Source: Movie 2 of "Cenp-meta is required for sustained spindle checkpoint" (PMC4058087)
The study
The authors film dividing neuroblasts in living third-instar Drosophila larval brains and ask what Cenp-meta, a kinesin-like protein related to vertebrate Cenp-E, does in mitosis and in the spindle assembly checkpoint.

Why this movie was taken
To measure mitotic timing in a cenp-metaΔ (null) mutant neuroblast, for comparison with wild type and the double mutant. The marker is RFP-Spc25, a kinetochore protein of the Ndc80 complex (called red in the caption, grey in the frames shown). Nuclear envelope breakdown is scored when the signal becomes visible on kinetochores, anaphase onset when sister kinetochores begin to separate. Single panel; spinning disk confocal, maximum projection of seven 1-µm steps, about 20 s apart, 21°C. Clock printed in minutes, 0.00 to 13.54. No scale bar is visible in the frames seen.

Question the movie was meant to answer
How do the kinetochores behave over time in this mutant cell, and when, if at all, does anaphase begin?

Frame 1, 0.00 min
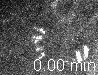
A neuroblast is a large stem cell of the fly larval brain that divides repeatedly, and each division depends on kinetochores, the protein assemblies that couple each sister chromatid to spindle microtubules. Spc25 belongs to the Ndc80 complex, the main microtubule-binding part, so RFP-Spc25 marks where kinetochores are and how they move. Normally sister kinetochores attach to opposite poles and congress to the spindle equator, while unattached ones keep the Mad2-dependent checkpoint active and hold off anaphase. Cenp-E-type kinesins in other animals carry chromosomes toward the equator and help stabilise attachments; this cell lacks the fly relative, Cenp-meta, so the movie tests whether alignment fails and whether anaphase waits for it.

The cell on the left has kinetochores already loaded with Spc25, in several separate, fairly weak clusters strung along a shallow arc. That fits a cell at or soon after nuclear envelope breakdown, in early prometaphase with no compact plate, though the exact moment of breakdown cannot be fixed from one frame. A neighbour on the right, probably a different cell further along in its own division, carries two much brighter, roughly parallel bars with a gap between them. They could be paired sister kinetochores on either side of a metaphase plate, which look much like this in a wild-type neuroblast from the same study, or sisters just parting in anaphase; only their spacing over time can tell.

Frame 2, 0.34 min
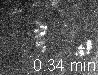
The left cell is still in prometaphase: its kinetochores keep Spc25 but remain in separate clusters with no compact plate. Both cells' signals shifted the same way by a similar amount, so most of that displacement is tissue or stage drift rather than chromosome transport. Beyond the drift, the middle clusters of the left cell have changed arrangement and now lie nearer the upper group. That is probably chromosomes being pulled and turned as microtubules capture and release their kinetochores, though 20 seconds and a projected view cannot show whether this is progress toward the equator.

In the neighbour, the two bright kinetochore sets remain apart, and the gap has barely changed. There is no clear poleward movement, which fits sister kinetochores held across a metaphase plate better than sisters separating, although one interval is too short to exclude early anaphase. The set nearer the left cell looks more ragged, with a small spot on its outer side, possibly kinetochores not clustered with the rest.

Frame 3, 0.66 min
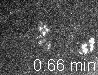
The neighbour's two kinetochore sets have not moved apart. Allowing for the drift that carries both cells the same way, the space between them is unchanged within measurement scatter. Sisters in active anaphase should separate measurably in 40 seconds, so these are probably paired sister kinetochores held on either side of a metaphase or late prometaphase plate, although a paused or tilted anaphase remains possible. The small outlying spot persists as a short streak beside the set nearer the left cell, so it is probably a real kinetochore or small group lying off the main array. Poor alignment without Cenp-meta could produce this, but one outlier does not show it.

The left cell remains in prometaphase. Its upper kinetochores have rearranged into a tighter group and the lower clusters lie slightly closer to it, perhaps early gathering by spindle microtubules, but no plate has formed.

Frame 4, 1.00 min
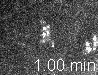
The left cell's kinetochores are gathering into one elongated array, though it is still in prometaphase. Once the shared drift is subtracted, the outermost groups have hardly moved, including the lone lower one. The upper kinetochores now extend down toward the lower clusters and nearly close the gap between them. Spindle microtubules are probably pulling and reorienting these chromosomes, so some gathering is occurring without Cenp-meta. Parts of the array look two abreast, perhaps sister kinetochores beginning to face opposite poles, but a projection cannot show attachment. The lone lower group and a faint upper one remain apart, so alignment is incomplete.

The neighbour's two sets are still no farther apart after a full minute, which strengthens the reading of paired sisters, still held together, under tension near metaphase. Its outlying streak is now only a weak spot close to the main set; those kinetochores may have joined it, turned or left the imaged depth.

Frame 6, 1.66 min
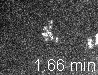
The left cell remains in prometaphase, and its chromosomes are being rearranged rather than settling into a plate. After subtracting the drift shared with the neighbour, the upper end and the lone lower kinetochore group stay about as far apart as before, while the middle kinetochores spread sideways and the upper ones separate into distinct spots. The narrow array I described at 1.00 min was therefore not steady progress toward alignment. The lower group seemed to join the rest at 1.32 min but lies apart again, so that contact was brief or only a projection effect. The faint uppermost group is no longer distinct; it may have joined the others or left the imaged depth. Kinetochores are probably gaining, losing or changing microtubule attachments, which is also normal in early prometaphase, so this cannot yet be blamed on losing Cenp-meta.

The neighbour's kinetochore sets remain side by side. The gap may be slightly wider, but the far set now meets the field edge, so anaphase cannot be called.

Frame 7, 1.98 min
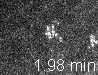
The left cell is still in prometaphase, with its kinetochores crowding into a more compact mass but not forming a plate. Relative to the lone lower group, which mostly follows the shared drift, the lower kinetochores of the main mass have shifted slightly up toward the others, so that mass has become shorter. Microtubule capture is probably drawing these chromosomes together, though rotation in the projected view could look similar. The lone group stays outside and now resolves more clearly into two spots, possibly the sister kinetochores of one chromosome, but their attachment cannot be read from this. At the upper end, only a faint spot or two remain apart from the mass. Stragglers are still normal this early, so they do not yet reveal a Cenp-meta defect.

The neighbour's far kinetochore set has now largely drifted out of the field, so its anaphase timing can no longer be judged. A small spot is again visible beside the near set, perhaps the earlier outlier, but its identity is uncertain.

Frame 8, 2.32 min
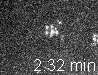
The left cell is still in prometaphase, and its main kinetochore mass has loosened sideways instead of condensing into a plate. After allowing for the drift shared with the neighbour, the kinetochores on the side away from the neighbour have lagged behind. They now stand as two spots with a gap between them and the central group, while the kinetochores on the near side have moved roughly with the drift. Microtubules are probably pulling some chromosomes outward or turning them, so the compaction I noted at 1.98 min was not a lasting step toward alignment. One side peeling away is not anaphase, because the kinetochores have not split into two matched sets.

Two outliers remain outside the mass. The upper one is now a clearer spot, while the lower group is dimmer but moves with the drift. That dimming more likely reflects a change in depth than loss of Spc25. The neighbour keeps drifting out of the field and gives no new timing information.

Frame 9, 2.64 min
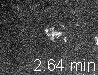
The left cell is still in prometaphase, and its kinetochores are spreading further instead of forming a plate. Compared with the drift of the two outliers and the neighbour, the upper kinetochore on the far side has lagged again, while those on the near side have moved slightly ahead. The main mass is therefore broader and looser, with a bridge of signal across its middle. Opposing microtubule pulls could stretch the array this way, as could chromosomes turning as they gain or lose attachments. The near-side kinetochores now appear as short, roughly parallel streaks, possibly sister pairs seen obliquely, but movement during the z-stack could also smear them.

The lower outlier is bright again and resolves into two or three spots, which supports a depth change rather than Spc25 loss as the cause of its earlier dimming. It and the now weaker upper outlier still lie off the mass, so alignment remains incomplete. Without two matched sets moving apart, anaphase has not begun.

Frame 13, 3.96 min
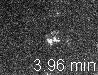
The left cell is still in prometaphase, but its central kinetochores are now better gathered than at 2.64 min. The broad, loose mass pulled in within about 20 seconds and stayed fairly compact. By 3.64 min, it had resolved into two short, roughly parallel rows, now two clumps side by side and nearly touching. These rows are probably sister kinetochores facing opposite poles, so some chromosomes may be bioriented and gathering near the equator without Cenp-meta, although a projection cannot prove attachment. The gap has not widened, and chromosomes remain outside, so this is not anaphase.

The upper outlier probably congressed. It resolved into two spots at 3.30 min, possibly one sister pair, lay clearly closer to the mass at 3.64, and is now succeeded by a faint group just above it, at roughly half the former distance. That stepwise approach favours inward transport over loss from the imaged depth, though turning of the array could contribute. The lower outlier is dim and has not followed; it keeps its distance, so alignment remains incomplete at nearly four minutes. That alone does not establish a delay.

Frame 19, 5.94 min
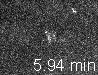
The left cell's kinetochores are reorganising into a looser, paired array, and anaphase has still not begun. From 3.96 to 4.96 min the two clumps lost definition and became a broad patch, which could be chromosomes turning or a shift in depth. Two roughly parallel rows begin to reappear at 5.28 min and have a clear gap by 5.62. They are probably sister kinetochores facing opposite poles, so more chromosomes may be bioriented without Cenp-meta. By 5.94 min the gap is no wider, whereas separating sisters should move steadily apart.

Alignment is still imperfect: a bright spot stands off the upper end of one row. The lower outlier persists beyond the neighbour-side row as a faint signal at nearly its former distance, so it has not clearly congressed although most kinetochores have gathered. The overall dimming probably reflects bleaching or depth rather than Spc25 loss.

A bright group that entered at the upper right moves differently from this array, so it probably belongs to another cell.

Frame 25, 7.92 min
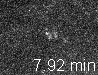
The left cell is still holding its sister kinetochores together, so anaphase has not begun almost eight minutes into the recording. The two rows persist; their spacing grows by about a fifth up to roughly 7 min and then levels off, even as their outlines shift. Levelling, rather than continued widening, is expected of sister pairs stretched by opposing spindle pulls but still joined by cohesin, and it strengthens the paired-sister reading, although a change of tilt could also widen the gap slightly. The rows now span less of the presumed equator, so they may be slightly more compact, though the signal is weak enough that kinetochores could simply be too faint to see.

A small, faint kinetochore group still lies beyond the row on the neighbour's side, recurring at the same offset from the array through 7.92 min. It is probably the lower outlier, a chromosome displaced largely along the spindle axis toward one pole. In human cells lacking CENP-E most chromosomes congress while a few stay trapped near the poles (PMC4282051), and this arrangement resembles that, though no pole is marked here. An unattached chromosome there could keep the checkpoint active, but Spc25 reports neither attachment nor Mad2.

The bright group from the other cell has faded from view, probably by leaving the imaged depth.

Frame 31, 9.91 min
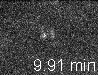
The left cell's long-standing off-plate kinetochore group appears to reach the main array, and there is no clear anaphase by almost ten minutes. The group still holds its old distance at 8.26 min. The rows then blur at 8.58, and at 8.92 the kinetochores form a diagonal string with a bright clump at the end where the group had lain. By 9.25 and 9.58 min two rows are back, the neighbour-side row carries a tail at its lower end, and the outlier's former place is empty; its offset along the spindle axis has roughly halved. Late congression is the simplest reading. In human cells, depolymerising microtubules can pull a bioriented chromosome to the equator in addition to CENP-E transport (PMC4282051), and something similar may act here. The spindle was turning or shifting in depth at the same time, and the signal is weak, so I hold this with moderate confidence.

Since the order returned, the two sets have stood about a quarter farther apart than at 6.9–8.6 min. That could be stretching of paired sisters, a change of tilt or the first movement of anaphase; continued widening would point to anaphase.

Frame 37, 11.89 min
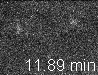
The neuroblast has entered anaphase: its sister kinetochores have split into two sets that keep moving apart. The gap grows slightly by 10.24 min, further by 10.57, then nearly doubles by 10.90, and reaches six to seven times its 9.91 min width. This sustained widening in opposite directions rules out stretching or tilt as the main cause. I would place onset near 10.2 min, give or take a frame or two; the small widening by 9.91 may have been its beginning.

Underneath, APC/C has presumably triggered separase to cut cohesin, freeing sisters to be pulled poleward while the spindle elongates. Without a pole marker, those two movements cannot be separated. A wild-type neuroblast filmed in the same study shows a similar slow first step followed by a jump, so that pattern is not peculiar to this mutant cell.

Anaphase therefore occurs without Cenp-meta, about a minute after the last visible outlier closed on the array and at least ten minutes after kinetochores became visible. The wild-type cell parts its sisters about 8.9 min after its kinetochores appear, but one cell each cannot establish a delay. No group remains at the outlier's old place. Faint specks near the equator, including a spot between the sets at 10.90, do not persist, and the weak signal could hide laggards.

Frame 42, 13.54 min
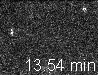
The neuroblast is carrying its anaphase through to late stages, with the two sister kinetochore sets still moving apart. Their separation grows by a little over a third from 11.89 to 13.54 min. The pace is well below that of the preceding minute and falls further, somewhat unevenly, to less than half by the end, as expected when kinetochores near the poles and spindle elongation slows. The axis also tilts, probably from spindle or tissue rotation.

Each set tightens from a diffuse patch into a compact, brighter cluster. Kinetochores are probably converging at the poles, though a return toward the imaged depth could contribute to the brightening, which need not mean more Spc25.

A faint, nearly stationary patch lies well off the line joining the sets. A similar signal was already off to the side of the array at 10.24 and 10.57 min, before the sets had moved far apart, so it more likely belongs to another cell than to a lagging chromosome. Equal segregation still cannot be confirmed at this signal strength.

The continued separation supports anaphase onset near 10.2 min. This mutant cell therefore segregates most of its visible kinetochores without Cenp-meta, but one recording cannot show whether its timing is abnormal or its checkpoint intact.

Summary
Kinetochores couple sister chromatids to spindle microtubules. Cohesin holds the sisters together until the checkpoint is satisfied, after which separase frees them. RFP-Spc25 shows where kinetochores are, but not whether they are attached or signalling.

At 0.00 min the neuroblast is already in prometaphase, with scattered kinetochore clusters. They gather by 1.00 min, loosen by 2.64 and regather by about 3 min, probably as microtubule attachments change. An upper outlier closes on the mass between 3.30 and 3.96. Two short parallel rows, probably sisters facing opposite poles, appear at 3.64 min, blur, and return from 5.28, widening slightly and levelling by about 7 min. A lower kinetochore group stays beyond the neighbour-side row until about 8.3 min. The rows lose their order at 8.6–8.9 min and recover it by 9.25; over the same minute the lower group appears to join them. Sisters begin separating near 10.2 min, move fast after 10.57, and slow from about 11.9. By 13.54 min they form two compact, distant clusters.

The neighbour's two sets kept a constant spacing, so they were probably paired sisters near metaphase. It drifted away before its timing could be judged.

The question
Anaphase clearly occurs: the level spacing to 7.92 min, the widening from 10.24 to 11.89 and the distant sets at 13.54 show it. Onset is near 10.2 min, give or take a frame or two. Before that, most kinetochores gather unsteadily while at least one group stays off the plate for eight minutes. Anaphase follows about a minute after that group appears to join the array.

Kinetochores are already visible at 0.00 min, so the interval from nuclear envelope breakdown is at least about ten minutes. In the wild-type film of the same study, kinetochores form two tidy rows by about 3.3 min after they appear and sisters part at about 8.9 min; published wild-type neuroblasts exit mitosis about 6–7 min after breakdown (PMC4660220). This cell is therefore slower than that one control and less orderly, but single cells cannot establish a delay, and nothing here tests the checkpoint directly.

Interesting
First, one kinetochore group lies off the plate, largely along the spindle axis, from the start until about 8.3 min. It resembles the polar chromosomes left in human cells without CENP-E (PMC4282051). I have moderate confidence that it is one persistent group. Pole, histone and tubulin markers would show whether it sits at a pole and how it is attached.

Second, its apparent arrival at 8.9–9.6 min precedes anaphase by about a minute, as expected if the checkpoint was waiting for the last chromosome. The arrival coincides with blurring and turning of the rows, so a change of tilt or depth could mimic it. Imaging Spc25 with Mad2 in thinner z-steps would show whether that kinetochore carried Mad2 and lost it before onset; removing Mad2 should allow anaphase without waiting.

Third, separation starts slowly, then jumps after 10.57 min. The wild-type film shows the same two-step start, so this is probably ordinary anaphase rather than a Cenp-meta effect. Early poleward movement followed by spindle elongation could explain it, as could gradual cohesin loss. Faster 3D imaging with pole markers, and a separase or cohesin-cleavage sensor, would separate these.

